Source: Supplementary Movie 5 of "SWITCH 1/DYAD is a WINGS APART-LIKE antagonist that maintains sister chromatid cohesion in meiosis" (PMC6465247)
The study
The authors use Arabidopsis thaliana mutants, fluorescent reporters and protein-binding assays to ask how cohesin, the ring complex that holds sister chromatids together, is controlled during meiosis, and what the proteins WAPL and SWI1 do in this.

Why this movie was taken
It is the wild-type reference for a comparison with plants carrying a version of SWI1 mutated at its 13 candidate CDK phosphorylation sites. Male meiocytes are filmed live in an anther of a dissected flower bud. Green is REC8-GFP, a functional reporter for the meiotic kleisin subunit of cohesin. The paper does not name any other green structures in the view. Single panel, confocal. The movie starts at early leptotene; the printed clock runs from -1740 to 30 min. In the paper's quantification, metaphase I is time 0; the clock probably uses the same zero. The legend gives 15 min scan intervals, but 60 frames over this clock suggest about 30 min per frame. Scale bar 10 µm.

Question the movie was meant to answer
How do the amount and location of REC8-GFP in male meiocytes behave over time in wild-type plants?

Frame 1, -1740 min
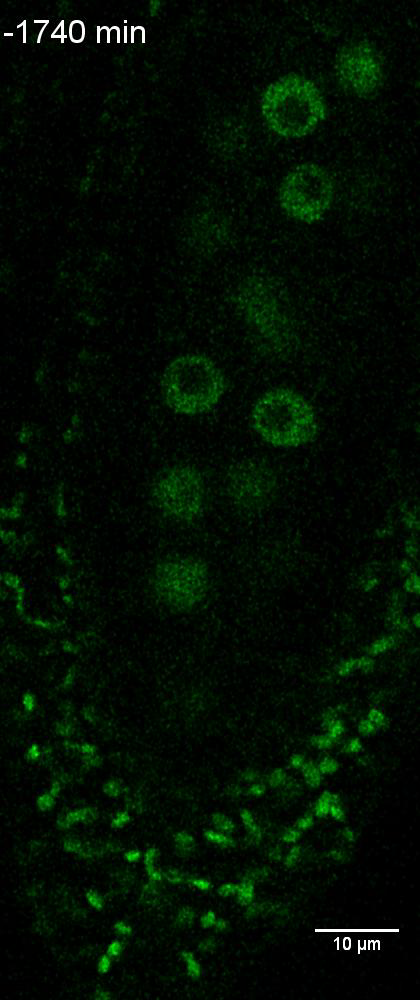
Male meiocytes lie in a column inside the anther lobe, enclosed by somatic wall layers, and each is starting the long prophase that precedes two divisions. After DNA replication, cohesin rings containing REC8 hold sister chromatids together and help build the chromosome axes on which homologues pair and recombine. From other work, WAPL opens and unloads cohesin, SWI1 counteracts WAPL in early prophase, and separase cleaves arm REC8 at anaphase I while centromeric REC8 is shielded until meiosis II. This wild-type sequence sets the normal timing of REC8 loss, against which SWI1 lacking its CDK sites can be judged.

At this point the meiocytes carry abundant REC8 confined to their nuclei, with little in the cytoplasm. In the sharpest nuclei, about 7 µm across, REC8-GFP fills the nucleoplasm as a fine, grainy mesh around a dark, roughly central gap, almost certainly the nucleolus, which excludes chromatin. No distinct threads are resolved, which fits early leptotene, when chromosomes are only beginning to condense; some of the signal could be unbound REC8. Fainter, filled nuclei probably lie off the focal plane. The small bright bodies in the surrounding wall cells are probably autofluorescent plastids, not cohesin.

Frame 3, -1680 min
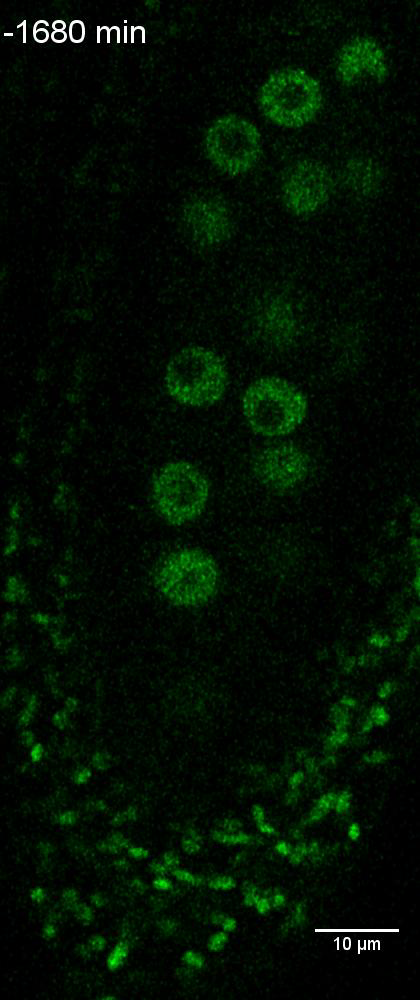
The meiocytes remain in early leptotene and may be adding REC8: over this hour the best-focused nuclei brighten by about 10-20%, while the signal stays nuclear and still forms a fine mesh without resolved threads. In other work on this reporter, a diffuse REC8 signal accumulates in the nucleoplasm at the onset of meiosis before threads form (PMC6559805). Axis formation is therefore either at an early stage or below what this imaging resolves, and there is no sign of cohesin removal. The extra nuclei are not cells newly switching on REC8. Nuclei that looked faint or filled now show the nucleolar gap as they come into the optical section, which supports the earlier focal-plane reading.

In a few meiocytes the nucleolus now sits off-centre, and in the uppermost nucleus it notches the edge of the REC8 signal, while others keep it central. In Arabidopsis, nucleolar movement to one side of the nucleus accompanies progress through leptotene, so this may be its beginning, but a tilted or shifted section could look the same. The presumed plastids in the wall cells merely rearrange.

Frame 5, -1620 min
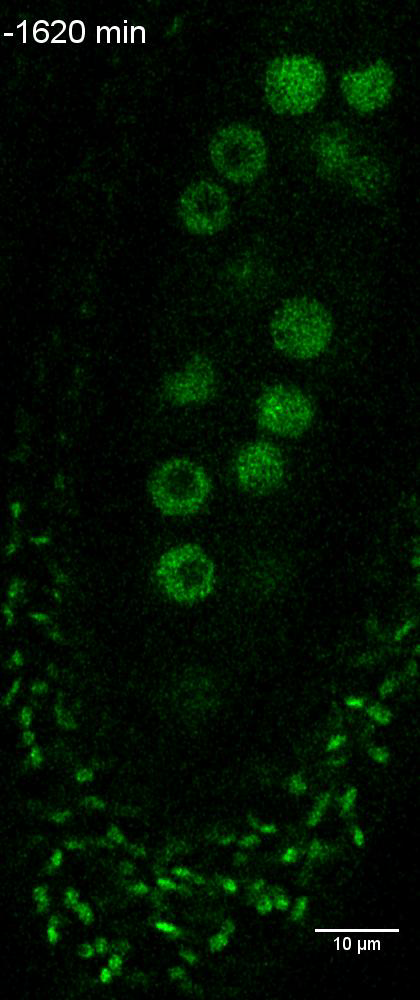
The meiocytes still appear to be in early leptotene, and their nuclear REC8 is probably still increasing. Nuclei with a clear nucleolar gap are about as bright as before, but several evenly filled ones now exceed them, so the brightest nuclei gain about a quarter over this hour while the wall-cell plastids do not change and the cytoplasm remains nearly dark. A few nuclei show short brighter patches within the mesh, but none resolves into a continuous thread, so these could be local chromatin condensation or just noise.

Several nuclei that had a nucleolar gap now look evenly filled, while the lowest meiocyte shows its gap more clearly. Loss of nucleoli is implausible this early; the cells have more likely shifted, so the section cuts above or below the nucleolus. One mid-column nucleolus went from the lower to the upper side of its nucleus before its gap disappeared, which could be nuclear rotation or nucleolar movement. The uppermost nucleus lost and regained its notch, so that notch is weaker evidence for progression than I suggested.

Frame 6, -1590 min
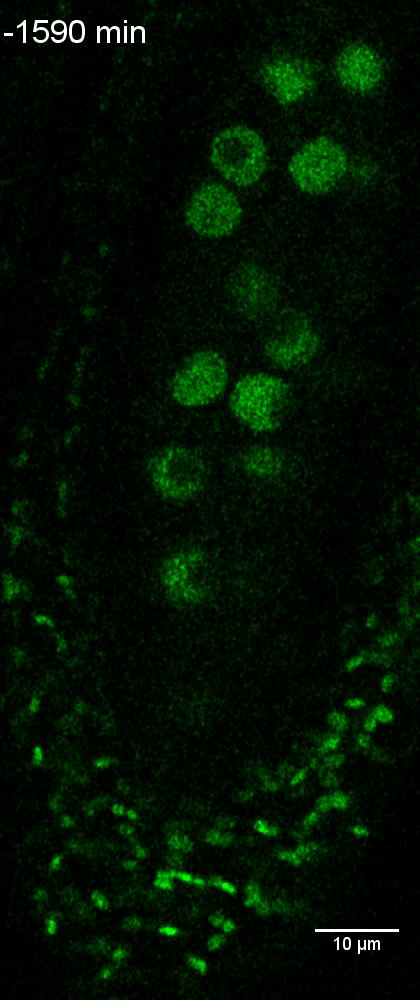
The meiocytes are probably moving through leptotene, with nucleoli shifting toward the nuclear edge while REC8 stays abundant and nuclear. In the two lowest nuclei, a closed rim of REC8 around the nucleolus has become a crescent open on one side. Two mid-column nuclei that looked filled now show a notch or an open side as well, facing different directions. Refocusing on a centred nucleolus would give a smaller ring or a filled disc, so these open rims mean that the nucleolus lies against the envelope. What is uncertain is whether it moved there or the nucleus turned to reveal it. One upper nucleus still has its nucleolus enclosed, so the cells may not be in step.

Some nuclei have dimmed, but others nearby have brightened, one of them filling in from a faint notched shape. This points to nuclei moving through the optical section rather than REC8 removal. The mesh still contains no continuous threads, so axes remain unresolved.

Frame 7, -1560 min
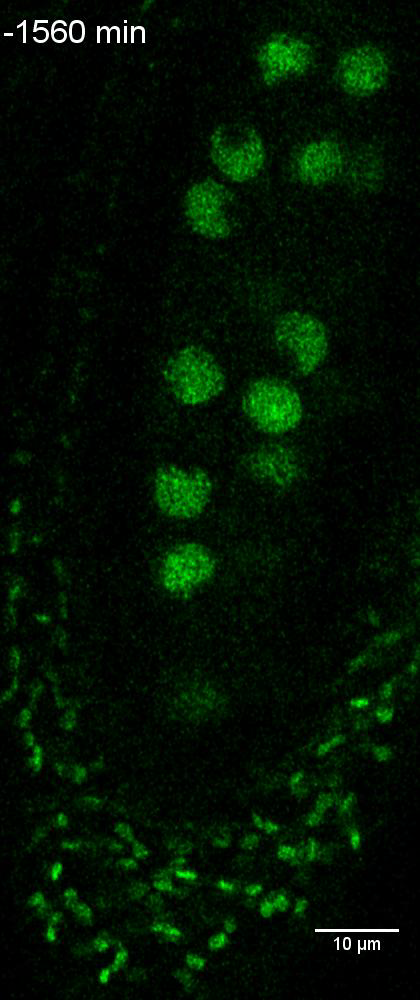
More meiocytes now have their nucleolus against the nuclear envelope, as expected for cells progressing through leptotene. The upper nucleus that still enclosed its nucleolus at -1590 min now has a REC8 rim open at the top, and its lower neighbour, evenly filled before, is notched on one side. Several mid-column nuclei are notched too. The notches face different directions, so the nucleoli show no common orientation across the column. Nuclear rotation could still account for any single case, but the same change recurring in several cells makes true nucleolar movement more likely.

The meiocytes also become clearly richer in nuclear REC8: the best-focused nuclei brighten by about a third within 30 min, while the wall-cell plastids do not. The two lowest nuclei, dim crescents before, return brighter than they were at -1620 min, one notched and one filled, so their dimming was focal but their gain is not only refocusing. New REC8 or chromatin packing into a smaller volume could both raise the signal. One weak nucleus shows a short streak, but no continuous axes are resolved.

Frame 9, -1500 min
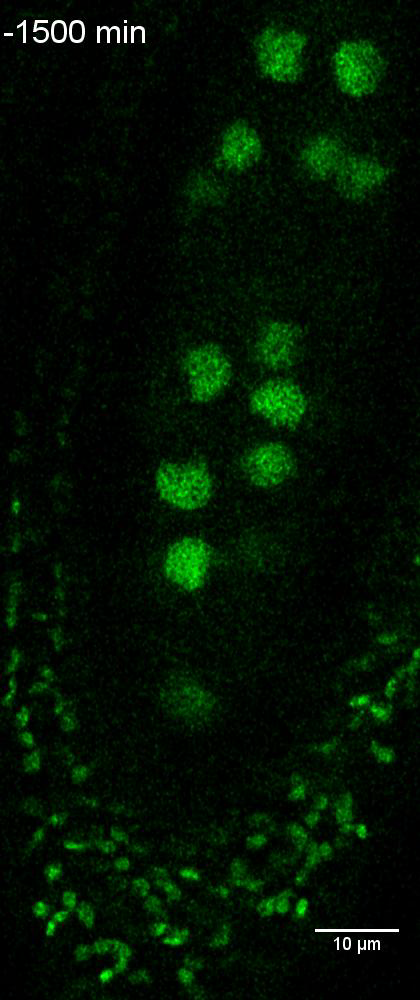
The meiocytes probably continue through leptotene with their nucleoli at the nuclear edge and their nuclear REC8 now concentrated to about twice its level at -1740 min. No well-focused nucleus now has a closed REC8 rim around a central gap. One mid-column nucleus keeps its notch on the upper side, which suggests that its nucleolus is held there rather than the nucleus turning freely. Its left-hand neighbour above, filled before, is now indented at the lower left. Two other notched nuclei have lost their gaps as they shrank or dimmed in section, so they do not show nucleoli moving back inward.

The best-focused nuclei gain roughly another 10%, and the REC8-filled region has narrowed from about 7 to about 6 µm across since the start. Such compaction would account for part of the doubling, and continued REC8 accumulation probably for the rest, but total REC8 per nucleus is not measured here. Dimming of one upper and one mid-column nucleus is matched by brightening of others, so it is focal. In the sharpest nuclei the mesh contains short strands and small dark pores, but similar texture was present at -1560 min and no continuous threads are resolved.

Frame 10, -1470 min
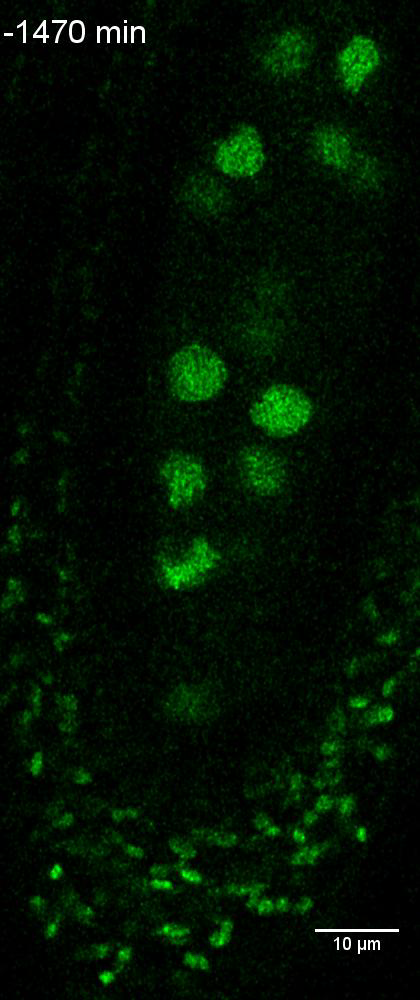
The meiocytes probably remain in leptotene, with REC8 still nuclear and abundant and with nucleoli lying at the nuclear edge. The lowest bright nucleus, nearly filled at -1500 min, is now a bent crescent open toward its upper left, as expected if the section now passes through a large peripheral nucleolus with chromatin pushed to one side. Two indented mid-column nuclei have become full, round discs, probably because the section now misses their nucleoli.

The left mid-column nucleus has lost its upper notch and now shows one at its lower right. This weakens my suggestion that its nucleolus was held in place: the nucleus may have turned or been cut at another level.

REC8 is not being unloaded in bulk, since some nuclei fade while others stay bright or brighten. The sharpest discs show finer, short streaks within the mesh, which could be early chromosome axes, but no continuous thread can be followed and noise remains possible.

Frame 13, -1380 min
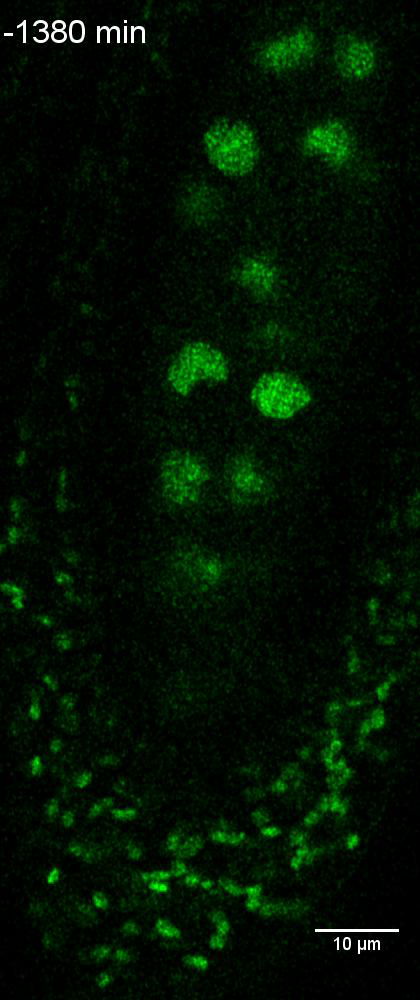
The meiocytes probably remain in leptotene, keeping an abundant nuclear REC8 pool with nucleoli at the nuclear edge. The upper left mid-column nucleus, a full disc at -1470 min, turned into a crescent open on its lower side, filled in again, and is now a crescent open in nearly the same direction. A nucleolus that lies against the envelope and passes in and out of the section explains this better than repeated movement inward and outward, and supports my earlier reading of the full discs.

The lowest bright meiocyte went from a bent crescent to an evenly filled disc, then dimmed to a weak patch within the last 30 min. The topmost pair dimmed as well, but the second pair from the top stayed bright or brightened and the brightest nuclei keep their level, so this is most likely focal drift, not REC8 removal. The mesh in the sharpest nuclei keeps the same fine grain as at -1470 min, and still no thread can be followed, so axis organisation has not visibly advanced.

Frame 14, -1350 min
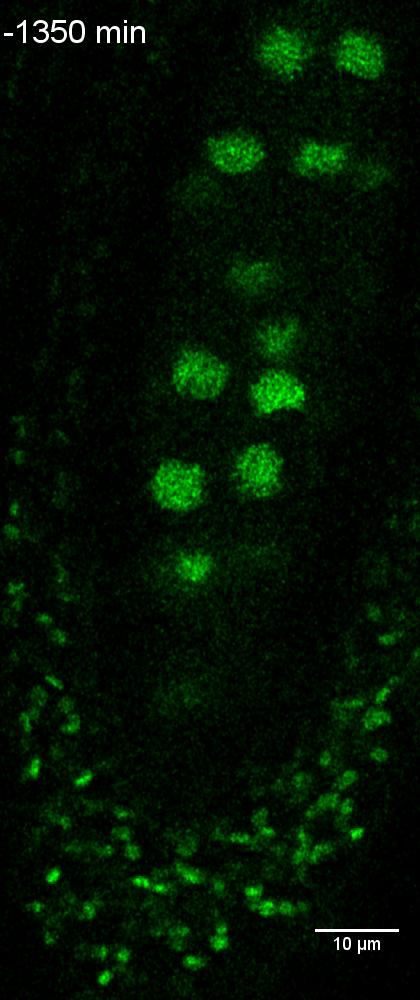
The meiocytes probably remain in leptotene, with no net loss of REC8 from their nuclei and nucleoli still at the nuclear edge. Two adjacent mid-column meiocytes have swapped appearance: the left one's deep crescent has filled into a round, slightly dimmer disc, while its right neighbour, a full disc before, now has a broad notch on its lower side. A small shift of the section would do this if the two peripheral nucleoli lie at different depths. Nuclear rotation is also possible, but nothing here requires a nucleolus to have moved inward.

The pair just below has gone from dim, diffuse patches to bright discs, and the weak patch beneath them has brightened too, supporting focal drift rather than REC8 removal as the cause of the earlier dimming. Their REC8 mesh shows short, curved strands between dark pores. These may be forming axes, but strands this short near the noise level do not yet establish a change in chromosome organisation.

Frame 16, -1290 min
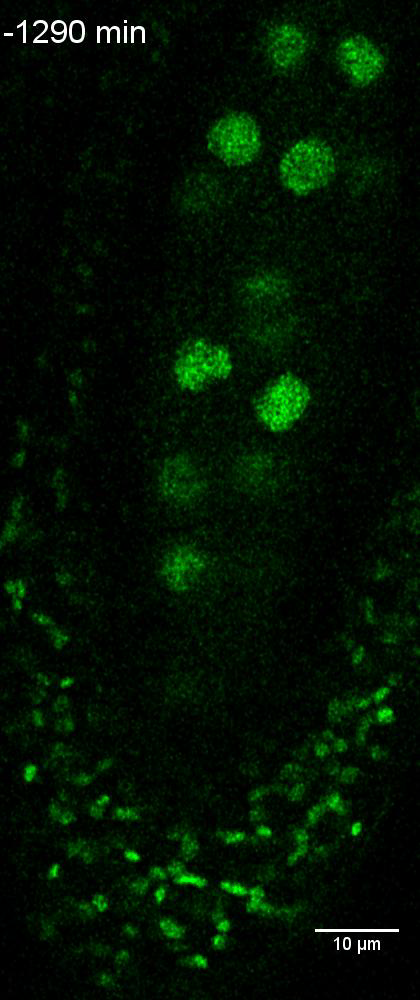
The meiocytes probably remain in leptotene, with abundant REC8 in their nuclei and nucleoli held at the nuclear edge. The two mid-column neighbours that swapped appearance by -1350 min have swapped back: the left one is again cut into, now on its lower right, first as a crescent and then as a smaller notch, while the right one has lost its notch and is a full oval. This reversal favours peripheral nucleoli passing in and out of the section over inward movement, though some rotation remains possible.

The pair below stayed bright for the first half hour, then both faded together to dim, blurred discs. Over the same 30 min, the second pair from the top sharpened into bright, round discs, so a tilt or drift of the tissue explains the fading better than REC8 unloading. The sharpest nuclei show a crisp mesh of short strands and dark pores, compatible with forming axes, but still without traceable threads.

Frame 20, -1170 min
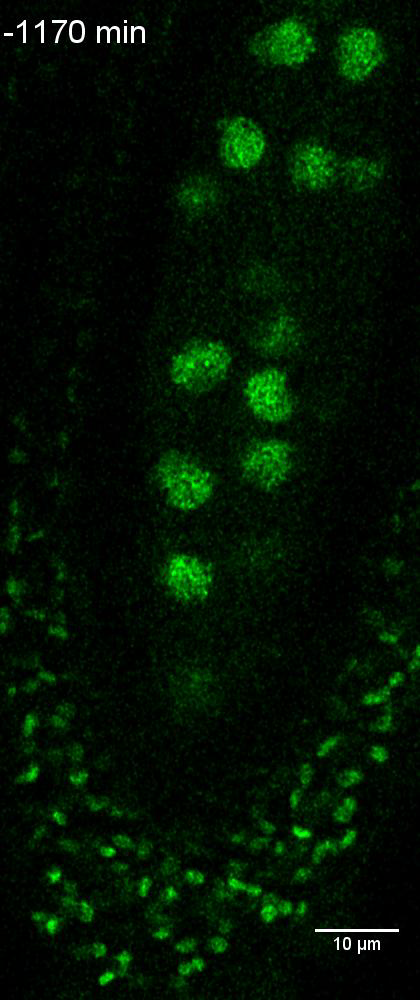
The meiocytes probably approach late leptotene with their REC8 pool still nuclear and intact, while chromosomes and nucleolus may be changing arrangement inside the nucleus. The right-hand mid-column nucleus, a full oval at -1290 min, is cut away on its lower right by -1230 min, flattened along its top at -1200 min, and now indented at its upper right. The indentation changes side while the nucleus stays bright, which a vertical focus shift alone explains poorly. A nucleolus sliding along the envelope, a slow turn of the nucleus, or a tilt of the section could do it, and one scan per 30 min cannot distinguish these. In other Arabidopsis work, rapid chromosome movements start only at zygotene, and centromeres in leptotene move no faster than in somatic nuclei (PMC11252379), so a fast driven movement would be unexpected if the cells are still in leptotene.

The lowest nucleus shrank to a faint streak and then recovered strongly, and the pair above it brightened at different times, so REC8 was not unloaded. The left member of that pair shows coarser strands with wider dark gaps, perhaps chromatin condensing along forming axes, though no thread can be followed.

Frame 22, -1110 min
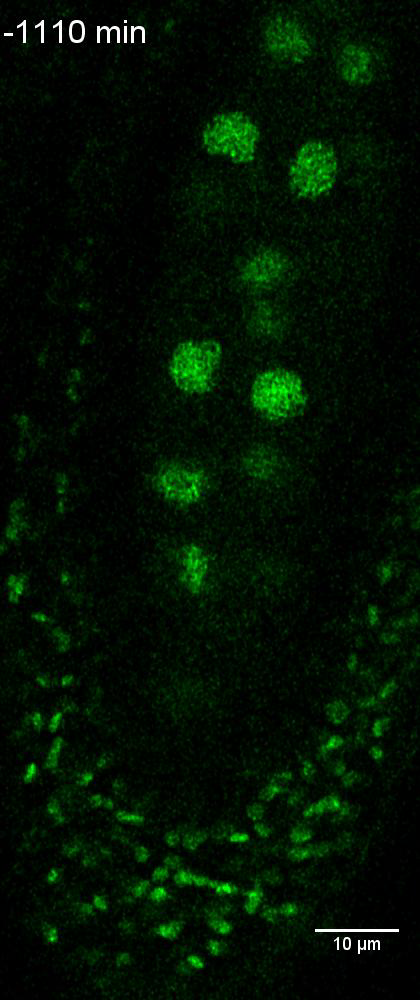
The meiocytes probably remain in late leptotene with their REC8 still nuclear and abundant, and the axes may be becoming better organised. In the sharpest nuclei, including the second pair from the top, REC8 forms fine, curved strands separated by dark pores. The left mid-column nucleus carries a thin REC8 arc around a small dark space at its upper right edge, perhaps chromatin bordering the nucleolus. This is closer to a thread than earlier texture, but one optical section cannot show a continuous axis.

The right mid-column nucleus opened into a deep notch along its top at -1140 min, then closed into a full disc. Its left neighbour below briefly enclosed a dim central gap. A nucleolus against the upper or lower envelope could look enclosed in section, so this need not mean a return to the centre.

The lowest nucleus brightened, then narrowed to a streak as its upper right neighbour faded, while a nucleus in the second pair sharpened, again favouring focal drift over cohesin removal.

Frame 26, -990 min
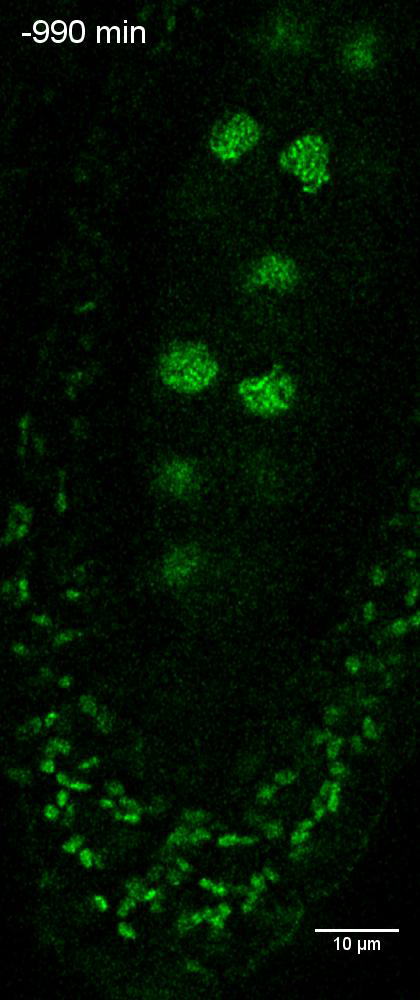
The meiocytes now organise REC8 along chromosome axes that can be resolved for short distances, placing them probably at the transition from late leptotene to zygotene. In the right mid-column nucleus, the even mesh at -1110 min has become distinct curved strands around wider dark gaps by -1020 min, and a short strand projects from its top edge at -990 min. The right nucleus of the second pair shows similar strands. Condensing axes, perhaps beginning to pair, would do this, but pairing cannot be judged without a synapsis marker.

The chromosomes also seem to be moving. The right mid-column nucleus is cut away on its lower left at -1050 and -1020 min, then along its top at -990 min. In other Arabidopsis work, SUN-dependent chromosome movements begin at zygotene and occur without rotation of the nuclear envelope (PMC11252379), so chromosomes shifting around a nucleolus that slides along the envelope is a likelier guess here than a turning nucleus, although a slow turn or a shift of the section remains possible.

REC8 shows no bulk loss: the two lowest nuclei sharpen at -1020 min, then blur, while the nucleus between the upper pairs brightens.

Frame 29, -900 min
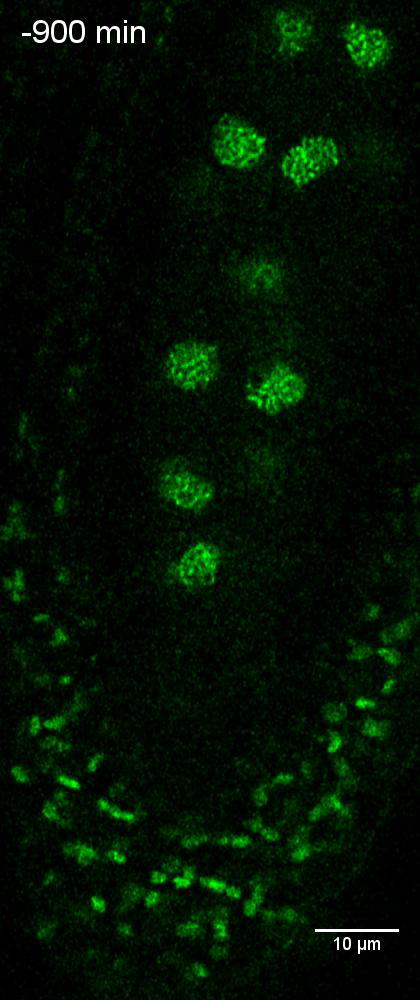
The meiocytes now carry REC8 along thread-like axes in most focused nuclei, so the column is probably entering zygotene roughly together. The left mid-column nucleus, a dense mesh at -990 min, shows short, near-parallel strands. Its right neighbour carries a bright strand along its flattened top at -930 min, then separate strands projecting into a gap on its left. Chromatin condensing along cohesin-rich axes would explain this. Paired and unpaired axes cannot be told apart here.

The left nuclei of both bright pairs open on their lower side at -930 min and are full again by -900 min. This brief, shared change suggests the section crossed peripheral nucleoli. The right mid-column gap moves from top to left while the nucleus stays bright, which fits chromosomes and nucleolus shifting inside the nucleus better than a simple change of focus, though a slow turn of the nucleus is not excluded.

REC8 remains abundant: the two lowest nuclei, blurred for an hour, return bright and stranded by -900 min, confirming that their earlier fading was focal.

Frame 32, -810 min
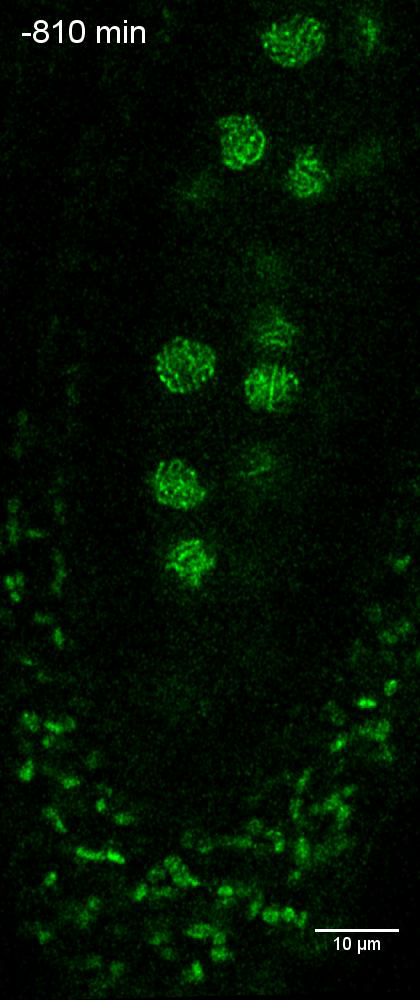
The meiocytes now carry REC8 on well-defined chromosome axes, placing them probably in mid to late zygotene. In the right mid-column nucleus, curved strands straighten into near-parallel threads, and by -810 min one runs almost across the nucleus, about 5 µm, the clearest continuous axis so far. The nucleus below its left neighbour shows a long thread beside a dark gap at -840 min, and the lowest nucleus has strands arching around a gap. Straight, neighbouring threads would fit homologues aligning or synapsing, but REC8 alone cannot show this.

Dark spaces between threads have widened, mainly as chromatin compacts along axes. The best-focused nuclei are also about a tenth dimmer than at -900 min while the wall-cell plastids hold their level. This could be the first loss of unbound or loosely held REC8, but a change this small could still be focal, and the threads themselves remain bright.

The left nucleus of the second pair is cut into from above, deeply by -840 min, then rounds up within 30 min, while threads elsewhere reorient between scans. This fits continuing chromosome movement, with section shifts contributing.

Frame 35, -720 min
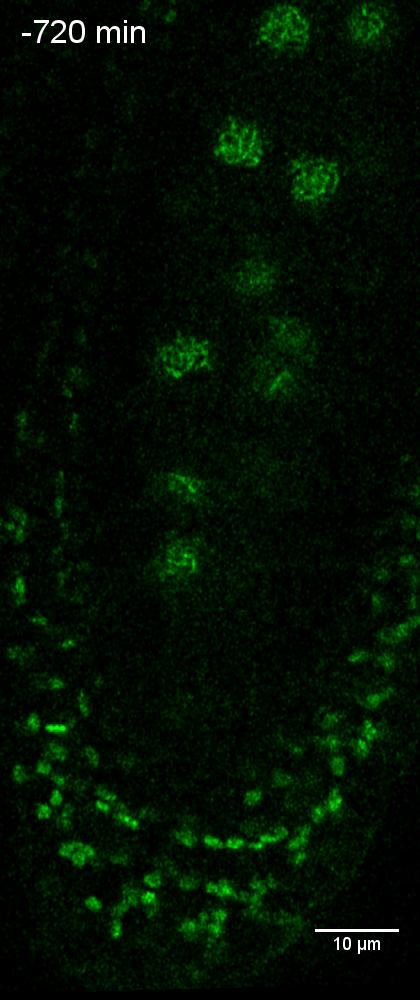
The meiocytes keep REC8 on chromosome axes, probably through late zygotene toward pachytene, but they are now losing part of it. The best-focused nuclei dim by about 30% between -810 and -720 min, while the wall-cell plastids keep their level. The dimming is shared: it includes the left mid-column nucleus and both nuclei of the second pair, although the right one of that pair is rounder and sharply threaded and clearly in focus. WAPL opening cohesin rings is a likely cause, since in other work on this reporter the signal becomes fainter in prophase as cohesin is removed (PMC6559805); a contribution from GFP bleaching cannot be excluded.

In the left mid-column nucleus, a dense mesh at -810 min becomes looser, curved threads with wider dark gaps and a ragged edge by -720 min. Chromatin compacting onto axes, perhaps as homologues synapse, would do this, and loss of REC8 between the threads could add to it, but REC8 alone cannot report synapsis.

The right mid-column nucleus loses its long straight thread within 30 min as it becomes a V open at the top, then fades to one short strand. Chromosome movement could start this change, but the strong fading of this nucleus and of the two lowest goes beyond the shared loss and is probably partly focal.

